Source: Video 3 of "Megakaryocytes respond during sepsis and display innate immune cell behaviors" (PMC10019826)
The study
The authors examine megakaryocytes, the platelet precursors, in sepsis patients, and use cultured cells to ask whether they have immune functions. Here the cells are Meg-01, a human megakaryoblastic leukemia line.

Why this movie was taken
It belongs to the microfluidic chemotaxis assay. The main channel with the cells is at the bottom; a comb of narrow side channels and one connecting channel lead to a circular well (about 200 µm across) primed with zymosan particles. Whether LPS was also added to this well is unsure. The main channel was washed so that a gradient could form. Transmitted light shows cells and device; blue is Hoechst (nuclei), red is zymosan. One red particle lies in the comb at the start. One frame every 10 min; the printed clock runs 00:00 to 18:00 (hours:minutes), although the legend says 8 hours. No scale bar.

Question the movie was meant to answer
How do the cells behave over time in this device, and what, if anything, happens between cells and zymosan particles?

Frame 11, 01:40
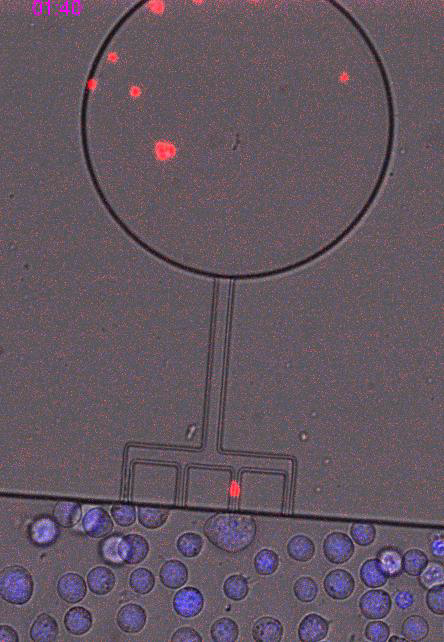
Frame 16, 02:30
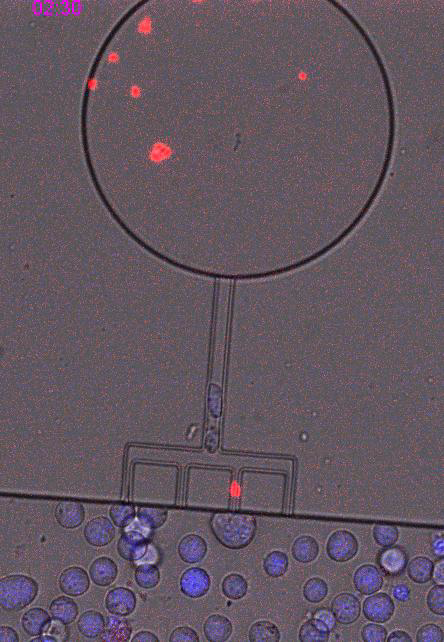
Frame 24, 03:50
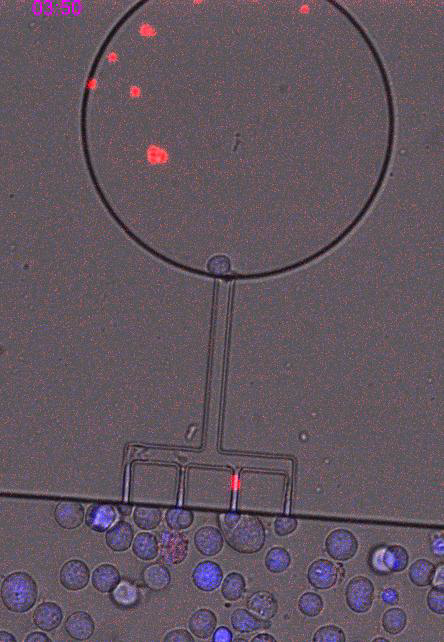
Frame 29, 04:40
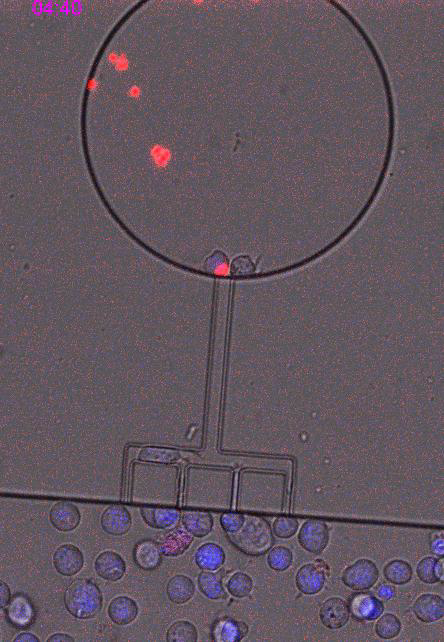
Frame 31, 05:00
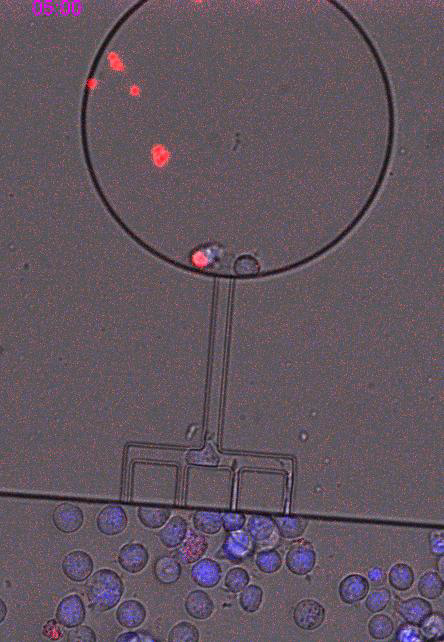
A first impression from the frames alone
Near-synchronous burst of thin processes in all four channels within about 30 min of the first cell leaving the connecting channel. Seen: the first cell emerges at about 03:20; processes appear in the left channel by 03:30, the second by 03:40 and all four by 03:50, while cell bodies stay outside. Two lead to whole-cell crossings, and no later cell completes entry by 18:00. Inference: a shared cue such as a restored gradient, a pressure pulse or a signal from the exiting cell could synchronise separate cells. Later clearing of the connecting channel gave no comparable burst, which weakens the simple plug explanation and suggests a fading cue or a small motile subset.

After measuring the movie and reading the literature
Four channels filled by cell arms together
In one of three wells, cells reached into all four small side channels within about 20 minutes, soon after the first cell had passed through; two of the four did so just after settling at an empty opening, and the other two wells give no support for the passing cell as the trigger.

Cause is untested here: there is no dye, tracer bead or unstimulated movie, and the exit-trigger test fails outside the movie chosen for the event.

Meg-01 cells along the main-channel wall reach into four narrow channels that join one passage to a zymosan well. In this well, the first cell has left the passage by frame 21, and processes filling more than half of each channel begin at frames 22, 23, 24 and 24, at 16-25 robust SD, while bare device stays flat. Two of the four cells then cross and none later. So the burst is real in 1 of 3 comb wells; the other two show two or more channels starting together but never all four.

Two of the four onsets have a plain proximate reason: the second and fourth mouths were empty until frames 22 and 23, and each process followed one frame after a cell settled. The first channel had been probed since frame 2. Why it surged at frame 22 is unexplained, and a giant cell hides the third mouth. Arrival is not sufficient: only 3 of 15 scored arrivals in channels 2-4 were followed within three frames by a process, none after frame 45, which fits a response that fades in this well. The mouth measure is also inconsistent across the other wells.

Does a leaving cell trigger probing? In the main movie 6 of 8 onsets follow an exit within three frames (p=0.008); in the other two wells 2 of 17 do (p=0.72), and a five-frame window does not rescue it (p=0.33). One of those wells fills two channels in the same frame before any cell has crossed, and the other does so about six hours after the last exit. Clustering of onsets within a well is significant when pooled (p=0.0016) but borderline without the chosen movie (p=0.12 in the active period, 0.02 overall). A dying cell lay by the comb during the burst, but red signal tracked probing in this well only weakly (p=0.11) and not in the others. The particle lodged in the comb did not move until the process reached it, against a flow pulse, though it may have been wedged.

The paper already counts such projections as 'Attempted' entry; timing was not found in what I could read, and supplementary figures S3-S4 could not be displayed. The nearest paper shows neutrophils altering gradient and resistance for followers. My best reading, at about even odds, is ordinary chemotactic probing by cells that happened to reach the openings together. What remains new is a single striking coincidence.

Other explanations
1. Exit of the first cell reopens the gradient or releases a signal, about 12%. For: in the main movie 6 of 8 half-length onsets fall within 3 frames of an exit (null 0.95, p=0.008) and 3 of 3 exits are followed by one; pooled over wells p=0.028 (3 frames) and 0.014 (5 frames). Against: the other two wells alone show no lock (2 of 17 onsets within 3 frames, p=0.72; 5 of 17 within 5 frames, p=0.33; at a lower threshold p=0.69 and 0.62); in Video_1 0 of 4 exits are followed within 3 frames. Video_5's first two-channel burst (frame 25) precedes any crossing and Video_1's frame-77/78 burst comes 36 frames after the previous exit. Channels filled while the connecting channel was busy against free: main 0.23/0.56, Video_5 0.42/0.87, but Video_1 0.58/0.42.
2. Dying cell or local crowding, about 12%. For: in the main movie a red granular cell lies near the comb in frames 21-41; 1.06 channels filled when red area is above 100 px, 0.10 otherwise; rho 0.52, but circular-shift p=0.11. Against: no relation in Video_1 (rho -0.03) or Video_5 (rho -0.24).
3. Run-wide cue, about 6%. For: the three comb wells share one drift curve (step r 0.975-0.985, mostly frames 1-7) and become active at frames 22-25. Against: crossings at frames 3 and 16 came earlier; arrivals not clustered (p=0.86).
4. Flow or pressure pulse, about 5%. Against: the comb particle stays within 1 px in frames 15-23 and moves 7 px only at 24 with the process; settled well particles do not move together; no bulk-flow or drift spike. Weak test: the particle may be wedged. Slightly for: cells near the comb shift 2.8 px towards the wall at 21-22, the largest such value in the intervals tested.
5. Artefact, under 1%. About 14% is left for causes not listed.

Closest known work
PMC10019826 (source; opened, passages): same projections, scored as 'Attempted'; no timing found.
PMC7220926 (nearest outside paper, same group's device work; opened, passages): neutrophils in small branching channels obstruct them, disturb the gradient behind and raise hydraulic resistance, so followers take the other branch. Same: a leader changes conditions for followers. Differs: neutrophils, and branch choice rather than near-simultaneous protrusion at four entrances.
PMC6211653 (opened, passages): megakaryocytes enter marrow vessels in vivo mainly as large protrusions; different setting.
PMC7804120, PMC6510777, PMC10150694 (abstract openings only): dHL-60 swarming, T cells in packed channels, competing fronts; none mentions synchronous entry.
Left as new: one well in which four entrances fill within 20 min, without an established cause.

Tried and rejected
Exit-triggered burst as a rule: strong in the chosen movie (p=0.008), absent in the other two (p=0.33-0.72), and the pooled p is carried by the chosen movie. Dying-cell trigger: suggestive in one well (p=0.11), absent in two. Flow pulse: no sign in particles or bulk flow, but these are poor tracers and optical flow is noisy at 2-9 px per frame. Plugging suppresses probing: opposite sign in one of three wells. Run-wide wave of arrivals at frames 21-24: striking in a chosen window, gone over the full movie, p=0.86. Mouth occupancy is unreliable in Video_5 (high blue background) and once a body has entered. Exit frames were read by eye from kymographs. Cannot be run here: dye for the gradient, tracer beads, unstimulated wells.

